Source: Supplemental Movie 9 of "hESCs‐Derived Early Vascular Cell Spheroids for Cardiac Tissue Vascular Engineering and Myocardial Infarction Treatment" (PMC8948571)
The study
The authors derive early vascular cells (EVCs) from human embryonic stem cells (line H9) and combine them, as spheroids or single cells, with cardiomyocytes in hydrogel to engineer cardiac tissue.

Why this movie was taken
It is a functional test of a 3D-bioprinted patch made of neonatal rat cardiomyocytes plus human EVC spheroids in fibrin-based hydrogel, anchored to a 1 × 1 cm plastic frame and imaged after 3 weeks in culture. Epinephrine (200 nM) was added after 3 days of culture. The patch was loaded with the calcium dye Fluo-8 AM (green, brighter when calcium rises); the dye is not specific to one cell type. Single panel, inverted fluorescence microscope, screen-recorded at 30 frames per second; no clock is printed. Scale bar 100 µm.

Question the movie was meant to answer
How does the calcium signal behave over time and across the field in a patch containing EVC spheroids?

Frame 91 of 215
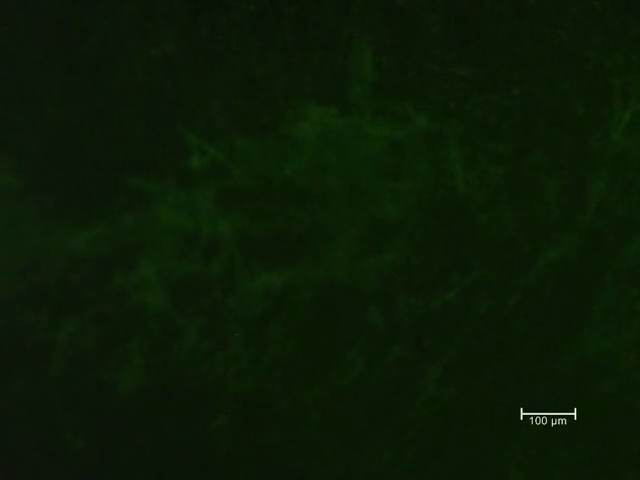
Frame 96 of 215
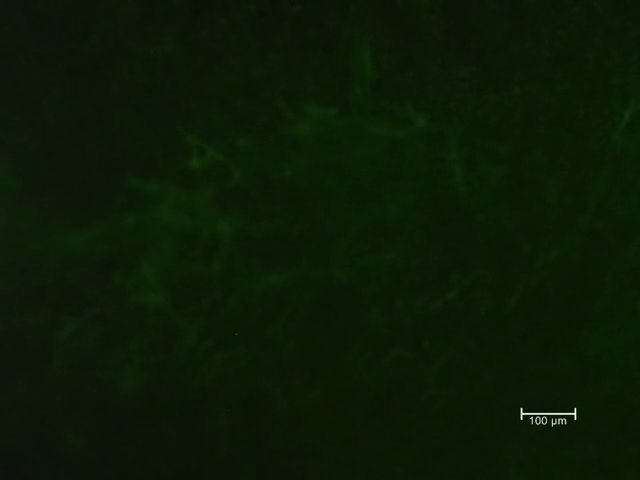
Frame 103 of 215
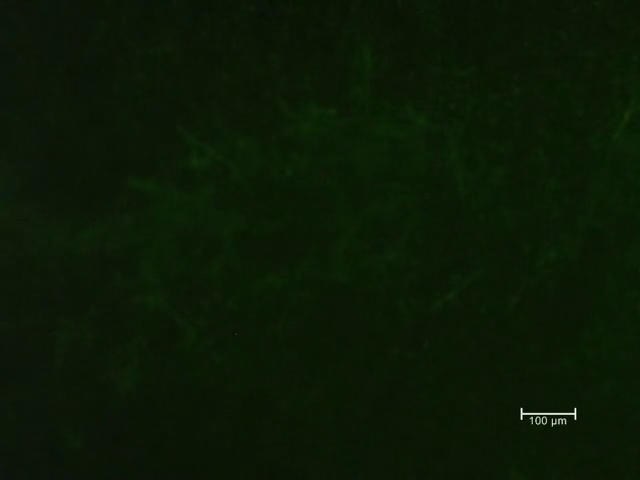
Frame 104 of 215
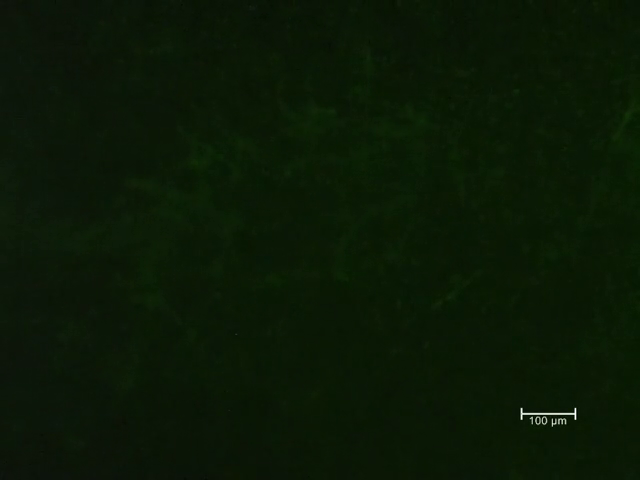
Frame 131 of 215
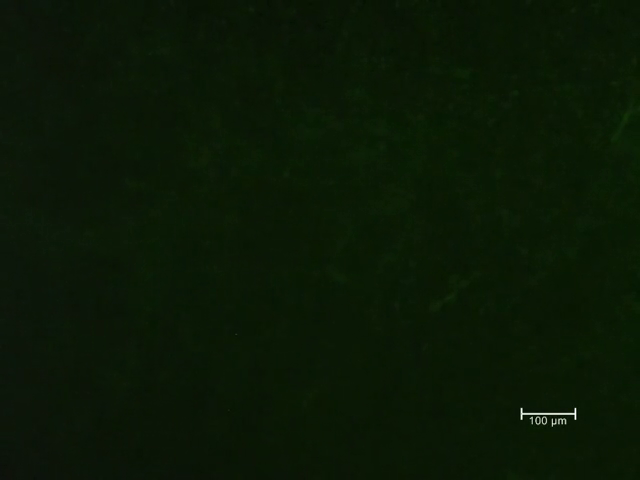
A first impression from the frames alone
Activation looks stepped: two broad compartments each fire almost together, with a pause between them. Seen in frames: at frames 86, 137 and 189 the lower branches, from the band below the centre toward the edge strand, brighten over hundreds of micrometres while the meshwork next to them is still dark. At 189-190 the central area and much of the far meshwork then appear within one frame. Smooth slow conduction should give a gradual front, so the lag seems concentrated at a border. Established knowledge: narrow bridges, poor gap-junction coupling or an abrupt expansion of tissue can delay conduction locally. Inference: the printed tissue may contain two well-coupled bundles joined by a weak link, possibly around gel or non-muscle cells. The repeated images make the lag only one or two true samples, so a gradual front could have been missed, and different dye rise times could look stepped.

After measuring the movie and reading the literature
Apparent two-step calcium wave is graded, undersampled
In one printed heart-muscle patch the calcium signal seems to jump between two blocks of tissue in all four beats, but combining the beats shows a graded, uneven spread, and the camera is too slow to tell whether there is also a real pause at the border.

First, what cannot be tested. No beat sampled the interval in which a pause at the border would fall, and there is no voltage signal or cell marker. A local delay there is neither shown nor excluded.

In 4 of 4 beats, in one field of one patch, cells in the lower right and below the centre are bright one true image before the centre and meshwork. The two states the reader saw are real. The claim that each side fires almost together is not. The recorder repeats each image two to three times, so each beat gives one image of the early spread, and the beats were caught at different moments. In beat 3 only the edge strand and some low cells are up; in beat 4 the left band begins; in beats 1 and 2 it fills. If a side had one onset and a linear rise, the ratio of beat 3 to beat 1 would be the same everywhere on it. It climbs from 0.16 to 0.66 on the early side and 0.35 to 0.70 on the late side, whereas simulated two-step tissue stayed at 0.36-0.46 on the early side even when blurred. The spread is therefore graded. The width of fitted onsets is weaker evidence, because blurred steps widen it too.

A smooth wave can look stepped at this rate: a simulated constant-speed front lit 2-15% and then 82-97% of the tissue. The measured values are 5-19% and 54-89%. The cardiomyocyte-only patch also goes from nearly dark to 75-92% in one image in 3 of 3 upstrokes, although its early patch is small and missing in one. That shows how coarse the sampling is, not the same two-region start.

Evidence against a simple wave: constant radial speed fits worst (0.613), and two compartments (0.481) fit slightly better than a plane or curved surface, though far worse than a free onset for each block (0.290). Speed is uneven. The onset map steepens above the band, about 40-50 ms over 80-130 micrometres. A smooth field can produce a similar false staircase, but only with one of the two rise shapes tried.

The paper says calcium spreads across the patch and plots one trace; the supplement has no further calcium data. Uneven conduction in printed patches is already published, as is delay at designed narrow-to-wide borders. The stepped look is best treated as undersampling of a graded, uneven spread whose cause is unknown. Voltage mapping at several hundred images per second would decide about the border.

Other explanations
1. Real local delay at the upper edge of the band, on top of graded spread on both sides: about 20%. For: fitted onset rises about 40-50 ms over some 80-130 um, flatter on both sides; two compartments beat simple smooth surfaces; the false staircase depends on the assumed rise shape. Against: a smooth field gives a similar staircase with a ramp rise; no beat samples the roughly 48 ms interval where it would lie (inferred). The added-pause test started from the fitted map and used the same ramp, so it is circular on this point.
2. Two compartments, each firing together: about 3%. Against: signal ratios vary about four-fold (early) and two-fold (late) within a side; the early simulation stays flat. For: two-compartment misfit beats simple surfaces.
3. Different calcium or dye rise shapes with nearly common excitation: about 10%, overlapping the above. A common onset with different linear rises is not consistent with the ratio test before saturation (inference); differing non-linear rises are not excluded.
4. Layers at different depth: cannot be tested in one widefield plane.
5. Recorder or codec fault: under 3%; the sequence repeats in 4 of 4 beats.

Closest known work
Nearest opened: PMC5496874 (passages), voltage mapping of bioprinted cardiomyocyte/fibroblast/endothelial patches. Same: printed patch; continuous conduction in most, occasional slow conduction with functional block when fibroblasts are 40%. Differs: human cells, paced, millimetre scale, proper mapping.
PMC6610482 (passages): designed narrow-to-wide hiPSC atrial sheets; conduction delay and block, mainly at high pacing rates; cites earlier neonatal rat work. Same: the border-delay idea. Differs: designed geometry, no vascular cells.
PMC5081362 (passages): model in which non-muscle inserts cause discontinuous conduction. Same: proposed mechanism. Differs: simulation.
PMC4585316 (not opened, search opening): slow conduction in mixed strands. PMC6823504 (not opened): slow imaging used to recover fast signals in neurons.
Left as new: only the graded calcium order in this one field, which is of a known kind.

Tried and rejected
Constant radial speed: worst smooth fit (0.613). Pure two-step: fails the ratio test. Onset spread as proof against steps: withdrawn, because blurred steps give 0.37-0.49. Movie 8 as showing the same two-region start: narrowed, because its early patch is small and absent in 1 of 3 beats. Steep zone read as a weak link: not kept, since smooth fields can fake it. Literal frame spacing: worse fit. Added-pause recovery: works only given the ramp and is partly circular. Local speeds of about 2-30 mm/s in most windows (one at 0.7 in sparse cells) are not claimed as conduction velocity. Bright-field lag in Movie 7: none, not informative. One script failed at the scale bar and was redone.

